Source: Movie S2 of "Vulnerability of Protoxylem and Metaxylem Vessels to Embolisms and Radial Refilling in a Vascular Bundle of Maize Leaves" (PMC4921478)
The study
The authors use synchrotron X-ray micro-imaging to watch water and air in the xylem of excised maize (Zea mays, wild type) leaves. A leaf is cut under water 10 cm from its tip, its cut end is exposed to air for 5 min so that vessels can empty, then the cut end is put back in water.

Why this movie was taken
It shows one vascular bundle during the rehydration step of the first dehydration/rehydration cycle. A maize bundle has a narrower protoxylem vessel (helical wall thickenings) between two wider metaxylem vessels (crossed at intervals by perforation plates). Single panel, greyscale phase-contrast X-ray, no stain or marker; contrast comes from edges such as cell walls and air-water boundaries. The view is about 2-3 mm above the cut; the water supply is below. Recorded at 5 frames per second, played at 2x; printed clock 0 to 75.8 s; scale bar 50 µm. The black arrowhead is not explained in the text. The sample's position in the frame differs between first and last frames.

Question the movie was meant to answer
Where and when does water appear or move in the emptied vessels of one bundle, and how do neighbouring vessels compare over time?

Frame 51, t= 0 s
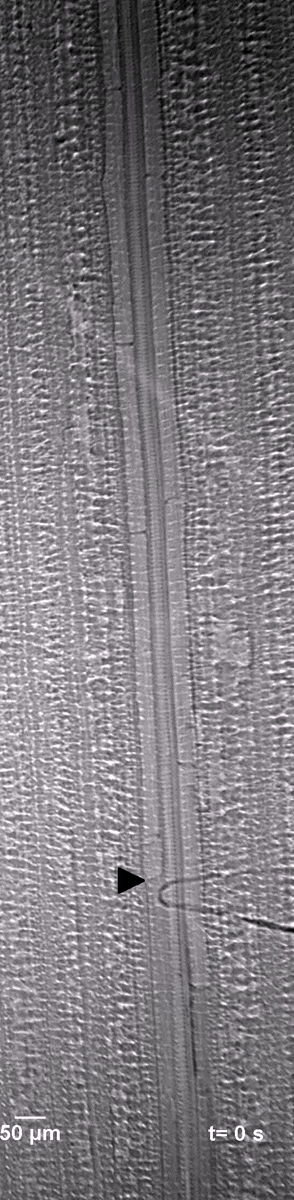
This is the water-transport tissue of a maize leaf: one vascular bundle whose narrow protoxylem, with closely spaced helical thickenings, runs between two wider metaxylem vessels. These conduits are dead, hollow cells joined end to end. In an intact leaf, evaporation pulls a continuous water column through them under tension, the thickened walls resist collapse, and perforation plates mark where one metaxylem element opens into the next. Air entering at a cut breaks that column. The experiment asks whether resupplied water can displace the air, and whether neighbouring vessels, which differ in width and internal barriers, refill in step.

Both metaxylem vessels look pale with crisp walls over most of their length, which fits gas-filled lumens, and thin cross-lines at intervals are probably perforation plates. Water already stands in both near the cut end. The vessel on the arrowhead's side has a faint rounded gas edge close to the arrowhead, with lower-contrast lumen below it, and the other vessel's gas ends about 180 µm closer to the cut. Whether either front is moving cannot be read from one frame. The protoxylem shows its helices sharply, so it is probably gas-filled too, although the dense thickenings darken it. The surrounding mesophyll is strongly mottled, as expected where cells border air spaces.

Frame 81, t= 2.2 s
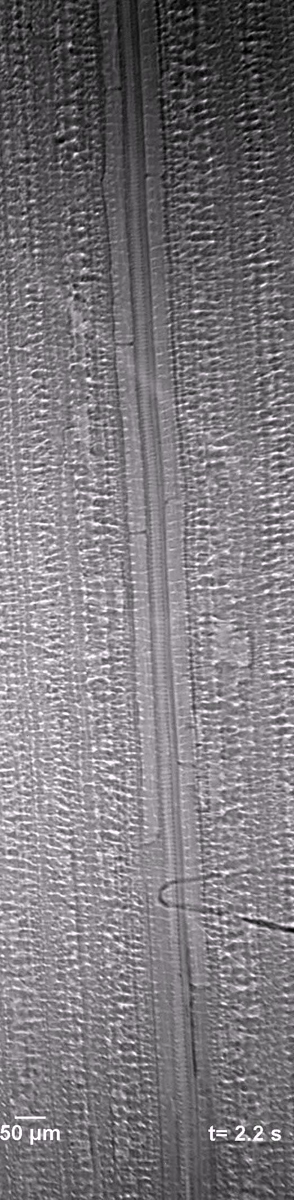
Water is refilling one of the two metaxylem vessels from the cut end. The gas column in the vessel on the arrowhead's side ends in a rounded lower edge, and this meniscus climbs steadily by about 55 µm in roughly 2 s (near 30 µm/s), leaving a darker, lower-contrast lumen behind it. The arrowhead therefore marks an air-water front with water below it.

The gas bulges toward the water, as expected when water wets the walls, so capillarity probably helps draw it upward; the excised leaf has no root pressure. Free capillary flow in so wide a tube should be far faster, so something holds it back, perhaps slowly escaping gas or resistance in the water path below. The front now lies close to a faint cross-line, possibly a perforation plate.

The other metaxylem vessel stays pale farther down, and its lower boundary does not move, so the two are not refilling in step. The protoxylem shows no clear change.

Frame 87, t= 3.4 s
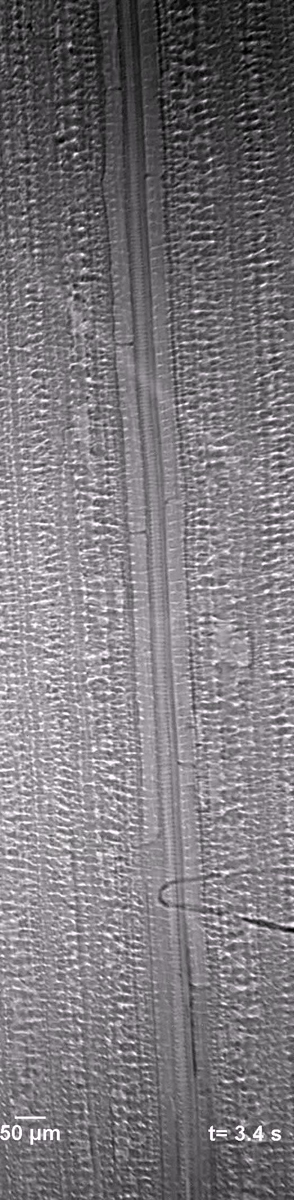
The refilling metaxylem vessel has stalled: its air-water front, which had been climbing at about 30 µm/s, holds its position for the whole 1.2 s. At its former speed it would have risen about 35 µm, an easily visible distance, so this is a real arrest, and the authors' brief "Stop" label marks the same event. The gas column above stays pale and the water-filled lumen below stays dark, so water is neither advancing nor draining back.

The front rests near the faint cross-line noted before, which fits a perforation plate pinning the meniscus. A wetting front can catch on a plate's rim where the lumen widens again beyond it, until water pressure bends the meniscus enough to pass. That is a guess: compressed gas or a blocked water path below could also stop it, and a sudden restart would favour pinning.

The other metaxylem vessel keeps its lower boundary, and the protoxylem shows no resolvable change.

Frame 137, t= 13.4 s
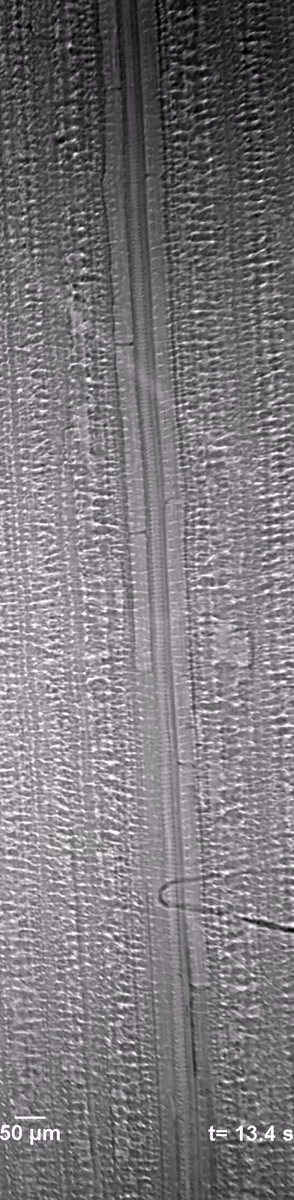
The stalled metaxylem vessel has started refilling again, and abruptly. Its air-water front stays pinned through 12.6 s, making the arrest more than 10 s long. By 12.8 s it has already jumped about 200 µm, so it moved at roughly 1 mm/s or faster, and by 13.4 s it has climbed about 280 µm in all, leaving the lumen below dark and low in contrast where water has replaced gas. The front is still moving but slowing fast, down to about 80 µm/s.

A long hold, a sudden release and a decaying burst fit pinning at a perforation plate. In an artificial channel with a mesh across it, a meniscus stops at the mesh and then accelerates once a critical pressure has built up behind it (PMC6331423). Here pressure probably rose below the plate until the meniscus passed, and the burst faded as that pressure was spent. Steadily compressed gas would more likely slow the front gradually, so it looks a weaker explanation for the stop, although a blockage clearing below could also give a sudden restart.

The neighbouring metaxylem vessel keeps its gas and its lower boundary, so this release is not shared across the bundle. The protoxylem shows no resolvable change.

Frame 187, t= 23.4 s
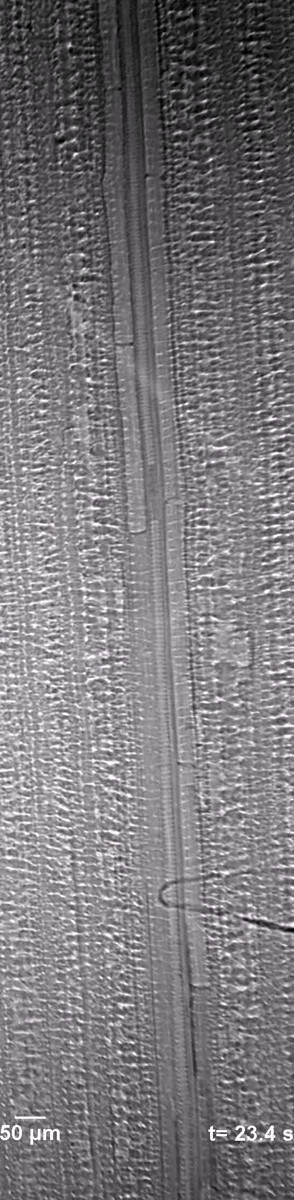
The refilling metaxylem vessel has run up to its next perforation plate and caught there, and within a fraction of a second the protoxylem beside it begins to take in water. After the fast release, the metaxylem front climbs at about 35-40 µm/s, then slows to about 25 µm/s. At 19.8 s it reaches the cross-line and stays there through 23.4 s, its meniscus curving toward the water. A second arrest, exactly at a plate, strengthens the case for pinning.

At 20.0 s the protoxylem's helical pattern fades in a short stretch roughly 100 µm above that plate, where the authors place an arrowhead. This is probably water replacing gas. Its lower edge descends quickly at first and then more slowly, lengthening the stretch by some 80 µm by 23.4 s. The lumen directly below still looks gas-filled, so the water probably did not climb the protoxylem from the cut. It more likely entered sideways, through walls or pits from neighbouring cells or the water-filled metaxylem, although a supply from above is possible. The tight timing suggests that the arrest raised pressure in the wet tissue around the vessel, but one coincidence cannot prove it.

The other metaxylem vessel keeps its gas. Between about 17.6 and 19 s a second pale, round-topped pocket, probably gas, rises into view from the cut side of this vessel and halts, leaving a water plug of about 330 µm between two gas columns.

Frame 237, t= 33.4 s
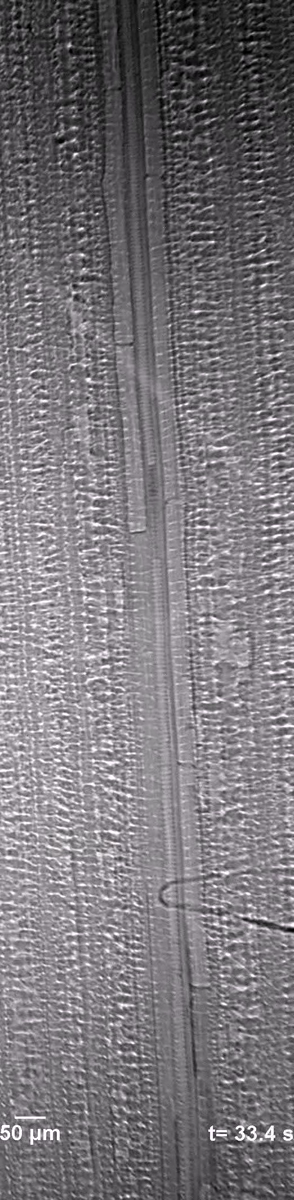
The protoxylem keeps filling from a point partway along its length, while the metaxylem front beside it stays caught at its perforation plate. The water-filled stretch grows in one direction only: its lower edge moves down at roughly 8 µm/s, passing at least 50 µm by 30 s, as the helical pattern of the gas-filled lumen loses contrast. Its upper edge stays put, with patterned, apparently gas-filled lumen still above.

A water column growing between two gas-filled stretches must be fed through the side, so the earlier alternative of supply from above is now less likely. Thin primary wall between the helical thickenings could let water through. The source may be neighbouring parenchyma or the water-filled metaxylem, but the stretch began above that vessel's front, so wet walls or living cells probably contribute. Why only the lower edge advances is unclear.

The metaxylem arrest now exceeds 13 s, longer than the first. The other metaxylem vessel keeps its gas.

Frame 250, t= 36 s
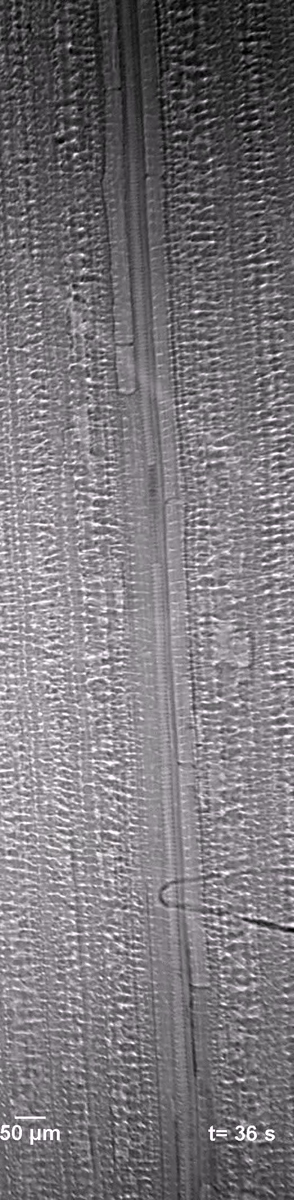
The pinned metaxylem vessel breaks free a second time and refills in a burst, then falls back to its slow pace. Its front holds at the perforation plate through 34.6 s, an arrest of more than 14 s. By 35.2 s it has jumped about 200 µm (at least 340 µm/s), leaving a dark, low-contrast lumen, and then creeps on at roughly 30 µm/s. The nearly flat edge at the plate has become a rounded meniscus bulging toward the water.

This repeats the first release and strengthens the case for pinning. Pressure probably builds in the water below while the plate holds; on release, water stored in elastic tissue or beside compressed gas may drive the burst, after which limited supply or slow gas escape sets the pace.

Water now flanks part of the protoxylem's upper, patterned stretch, yet its boundary does not move, so a water-filled neighbour does not refill it within about a second. The other metaxylem vessel keeps its gas.

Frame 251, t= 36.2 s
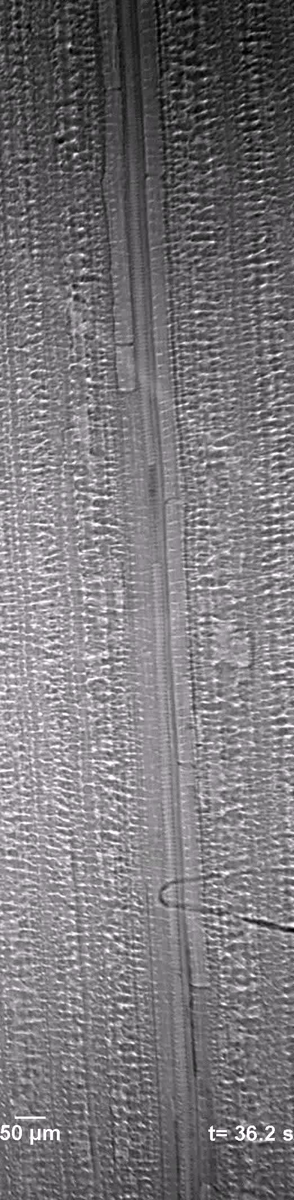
The bundle shows no new event over this 0.2 s, which is too short to reveal much at the refilling vessel's slow pace. At about 30 µm/s its front would climb only some 6 µm. The small rise of its rounded meniscus fits that creep but is close to the limit of what can be resolved, so it cannot show whether the speed has changed. It does argue against the burst still running, because at more than 340 µm/s the front would have risen about 70 µm.

The front now sits in open lumen, roughly 80 µm below the next cross-line, probably another perforation plate. If plates pin the meniscus, it should reach this one in about 3 s and stall there.

The other metaxylem vessel keeps its pale, gas-filled lumen and crisp cross-lines, and the protoxylem's filled stretch does not visibly change.

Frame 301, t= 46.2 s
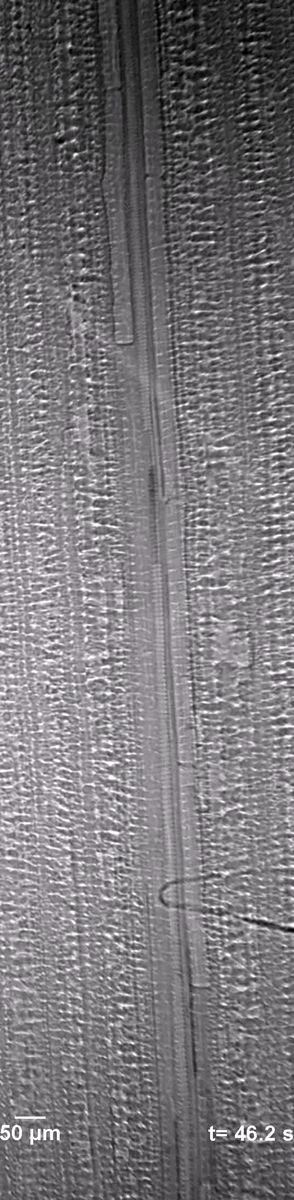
The refilling metaxylem vessel has stalled at a third perforation plate, as predicted, and about 4 s later water and gas rearrange suddenly in and beside the protoxylem. The metaxylem front creeps up at roughly 20-25 µm/s, reaches the cross-line at about 39.2 s and stays there through 46.2 s. While held, its rounded meniscus becomes flatter, so the pressure difference between gas and water is probably shrinking as water pressure builds against the plate.

From 43.6 s the lower end of the protoxylem's upper, helically patterned stretch fades. The loss spreads upward about 50 µm by 46.2 s, probably as water replaces gas. Within the same 0.2 s a thin strip between the protoxylem and the other metaxylem vessel turns pale over roughly 700 µm, and part of it gains sharp dark walls. Pale with sharp walls is how gas-filled lumens look here, so a narrow conduit has probably lost its water to gas. Maize bundles contain narrow vessels and tracheids that X-ray images do not usually resolve (PMC4861012). Its water may have passed into the protoxylem, but gas pushed out of the protoxylem could also have invaded it.

As at 20.0 s, the protoxylem changes while the metaxylem is blocked, which suggests, without proving, that held-back water moves sideways through pits or thin walls. The other metaxylem vessel still appears gas-filled.

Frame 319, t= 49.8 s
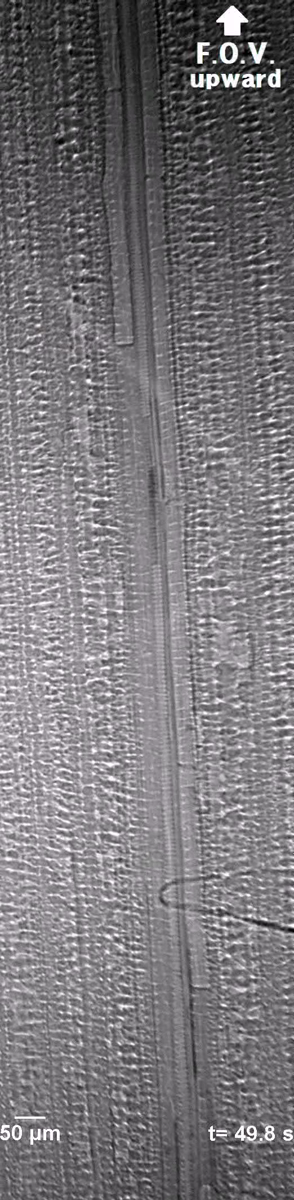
The protoxylem goes on filling slowly while the refilling metaxylem vessel stays blocked at its third perforation plate. The upper edge of the protoxylem's water-filled stretch advances about another 30 µm along the helices, in small steps and more slowly than just after it restarted. Water is therefore still entering or being redistributed several seconds into the arrest, which fits a slow sideways supply, although its source remains unseen.

The metaxylem's air-water front does not rise over these 3.6 s, so this arrest has lasted more than 10 s, about as long as the first and still shorter than the second. At the vessel's earlier creep of 20-30 µm/s the front would have climbed about 70-110 µm, so the plate is probably still pinning it while water pressure builds below.

The narrow pale strip beside the protoxylem persists, so the gas that probably entered it is stable for now. The other metaxylem vessel keeps its gas and its lower boundary. The authors' "F.O.V. upward" label announces a shift of the view, so any coming displacement of the whole bundle will not be water movement.

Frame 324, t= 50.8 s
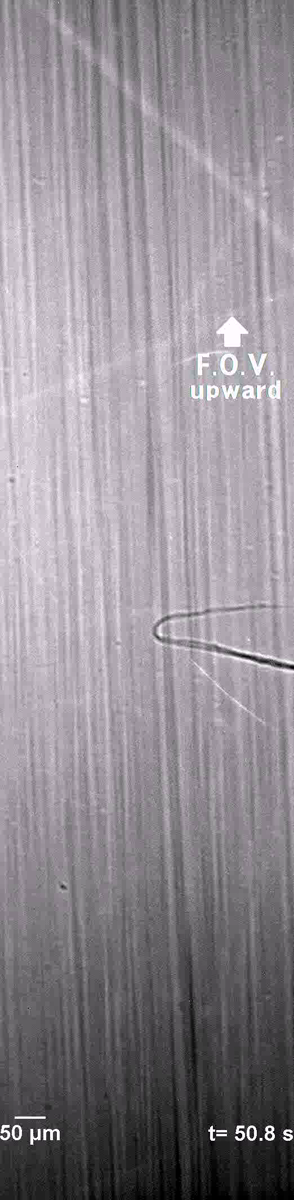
The bundle shows no refilling event that can be read here, because the view is moving up along the leaf. Through 50.2 s the stalled metaxylem front, the other metaxylem vessel's lower gas boundary and the surrounding mesophyll all shift downward together by some 10-15 µm. That is the leaf passing through the field; the front keeps its place relative to the bundle, so the third arrest lasts at least to 50.2 s.

From 50.4 s the motion smears cell walls and cross-lines into lengthwise streaks. A release from the plate, or further water entry into the protoxylem, could go unseen, and the darker look of the lower part at 50.8 s is not evidence of filling. The authors are probably moving toward the vessel segments still to be filled.

The looped filament does not travel with the leaf, so it belongs to the imaging setup and not to the bundle.

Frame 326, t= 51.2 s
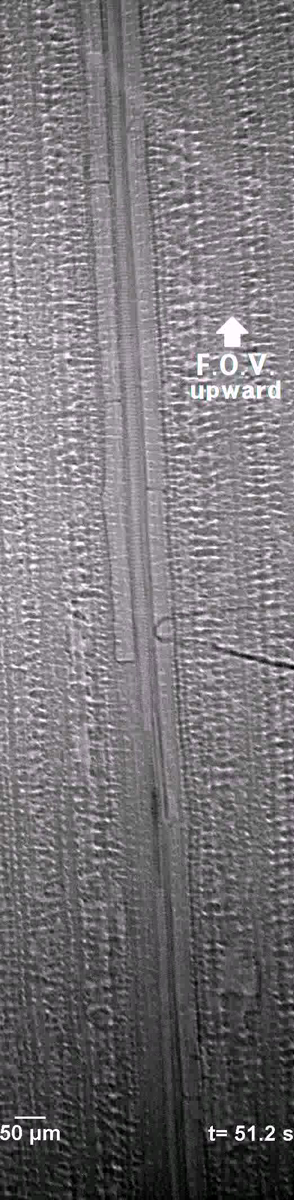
The bundle is readable again, and the third arrest has survived the shift of view: one metaxylem vessel still ends its gas column in a nearly flat edge at the third perforation plate. The leaf around it has moved by the same distance as this front, so the meniscus did not pass the plate during the blurred second.

In the other metaxylem vessel, a rounded line about 270 µm closer to the cut is a perforation plate already seen before the shift. Gas continued past it then, and the end of that gas column now probably lies out of view below. This vessel can therefore still be watched for new water in the visible part, but not for movement of its lower boundary.

Above the stalled front, pale, finely sculptured lumen continues for about 1 mm to the edge of the view, crossed by further lines. The next obvious one in the stalled vessel, probably a plate, lies about 400-450 µm ahead. If plates set the rhythm, the water should burst free and catch again there.

The protoxylem keeps its helical pattern higher up. The upper edge of its water-filled stretch lies about 110 µm below the metaxylem front, as before the shift, so it too gained little or nothing in the hidden second. The narrow pale strip beside it also persists.

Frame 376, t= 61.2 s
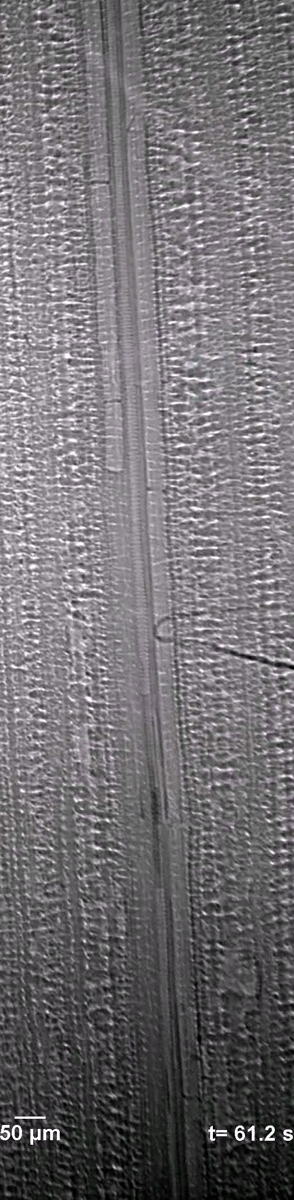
The stalled metaxylem vessel breaks through its third perforation plate, repeating the hold-and-release rhythm. Its flat air-water front does not move through 59.4 s, so this arrest lasts about 20 s, the longest so far. By 59.6 s it has jumped roughly 230 µm, at 1 mm/s or faster; the burst then decays within about 1 s to creep. By 61.2 s the front lies about 310 µm beyond the plate, with dark, low-contrast lumen behind it. Pressure building below a pinned meniscus remains the likeliest cause. The next cross-line, probably a plate, is about 120 µm ahead.

During the hold, the protoxylem's water-filled stretch extends upward by about 55 µm, in small steps, and its edge stops at about 57.4 s. The metaxylem's burst 2 s later does not move that edge again, so fast flow in the neighbour does not by itself push water into the protoxylem.

The visible part of the other metaxylem vessel keeps its pale, gas-filled lumen, so the release is again not shared, even within one bundle.

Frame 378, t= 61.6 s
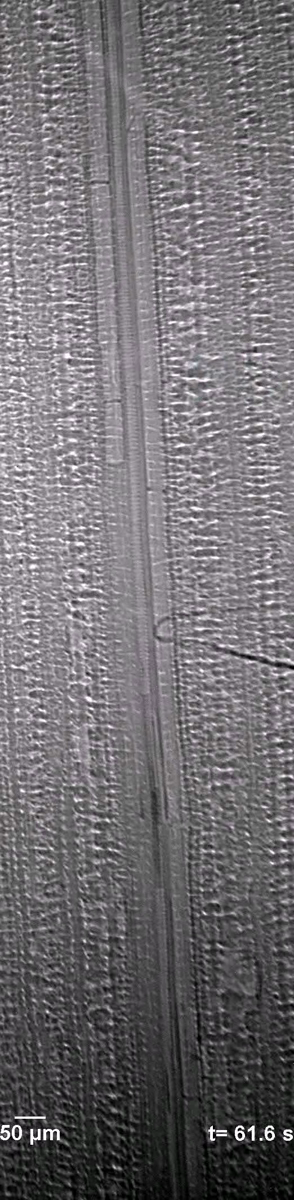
The refilling metaxylem vessel is back in its slow creep phase, so the burst that carried water through the third plate has ended. Its air-water front climbs about 12 µm in 0.4 s, roughly 30 µm/s, and low-contrast, water-filled lumen replaces the pale gas column behind it. The remaining gas still ends in a rounded edge toward the water.

This is close to the 20-30 µm/s seen in open lumen after the second release. Such a repeatable pace suggests that something shared by successive vessel elements, probably a limited water supply or slow gas escape, governs the creep, while the plates add the stops. So short an interval cannot separate these causes.

The next cross-line, probably a perforation plate, lies about 100 µm ahead; at this speed the front should reach it in 3-4 s and, if plates pin it, stall there. The other metaxylem vessel keeps its gas in the visible stretch, and the protoxylem shows no resolvable change.

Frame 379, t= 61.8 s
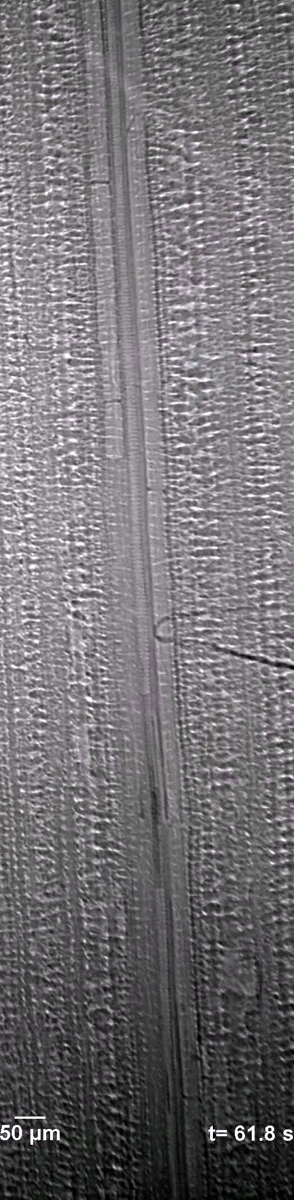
The refilling metaxylem vessel continues its slow creep, with no new stop or burst. Over 0.2 s its air-water front rises about 8 µm while the cross-line ahead stays put, so water is advancing inside the vessel and the leaf is not shifting. That suggests 30-40 µm/s, but over so small a step the uncertainty is too large to claim a speed-up from the earlier 30 µm/s. The gas just displaced gives way to low-contrast, water-filled lumen.

The front is now about 90 µm short of the probable perforation plate. It shows no slowing yet, which would fit a plate that stops water only on contact, although this interval is too short to exclude gradual braking by compressed gas.

The protoxylem beside the front keeps its helical pattern, and the other metaxylem vessel keeps its gas, so passage of the front triggers no immediate filling in either neighbour.

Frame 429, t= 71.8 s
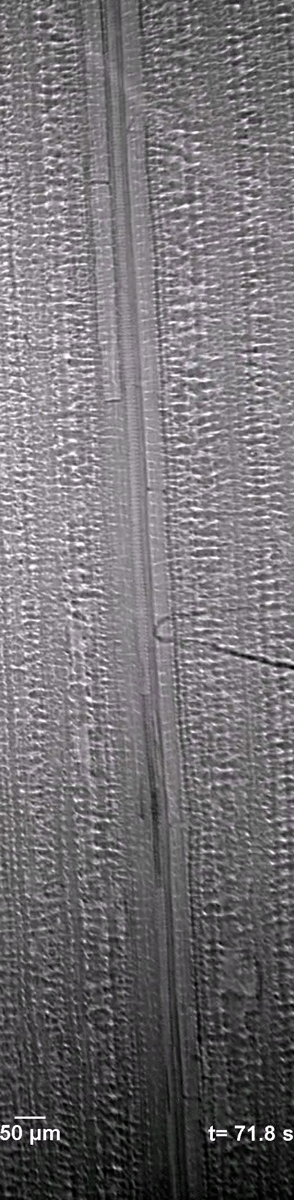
The refilling metaxylem vessel has caught at its fourth perforation plate, as predicted. Its air-water front climbs at a steady 30-35 µm/s, reaches the cross-line at about 64.2 s and has settled there by 64.8 s, where the authors print "Stop". It then holds for about 7 s, leaving low-contrast, water-filled lumen right up to the plate. The steady approach followed by arrest on contact favours pinning at the plate over gradual braking by compressed gas, while supply or gas escape probably sets the creep.

From about 68.4 s, some 4 s into this arrest and well below the front, the narrow pale strip between the protoxylem and the other metaxylem vessel begins to darken. Its lower edge rises about 75 µm by 71 s, and a stretch just below darkens as well. Water is probably refilling the narrow conduit that gas seemed to enter at 43.6 s, leaving shorter gas remnants higher up. As at 20.0 and 43.6 s, water appears beside a blocked metaxylem, which suggests sideways passage of pressure or water, without proving it.

The other metaxylem vessel keeps its gas in the visible stretch. The protoxylem beside the plate keeps its helical pattern.

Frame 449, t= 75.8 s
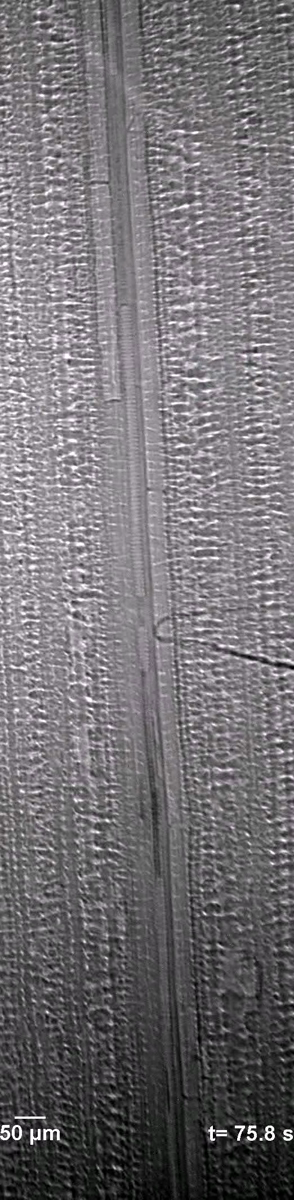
The protoxylem takes in water abruptly at several places, and its gas breaks into separate pockets. Within 0.2 s, between 72.0 and 72.2 s, the helical pattern loses contrast along a stretch of about 390 µm ending at the upper arrowhead, and a water-filled gap about 50 µm long opens at the lower one. Below the gap, a pocket roughly 70 µm long remains, its lower end about 40 µm higher than before. In the same step the lower end of the older water-filled stretch draws up by about 15 µm. All these edges then hold through 75.8 s.

Water probably thickened along the wetted, ridged wall until it bridged the lumen. Distant places changing together suggest that they share one gas column, so that a pressure change in it acted on all of them; the retreat of the lower end fits such a shift. The upper filled stretch lies beside metaxylem still holding gas above its front, so wet walls, parenchyma or supply from above are likelier sources there. Dissolution seems too slow for this jump; gas may have shifted, or vapour collapsed.

The refilling metaxylem stays at its fourth plate, now over 10 s, and the other keeps its gas in view. The protoxylem can therefore refill while metaxylem is blocked.

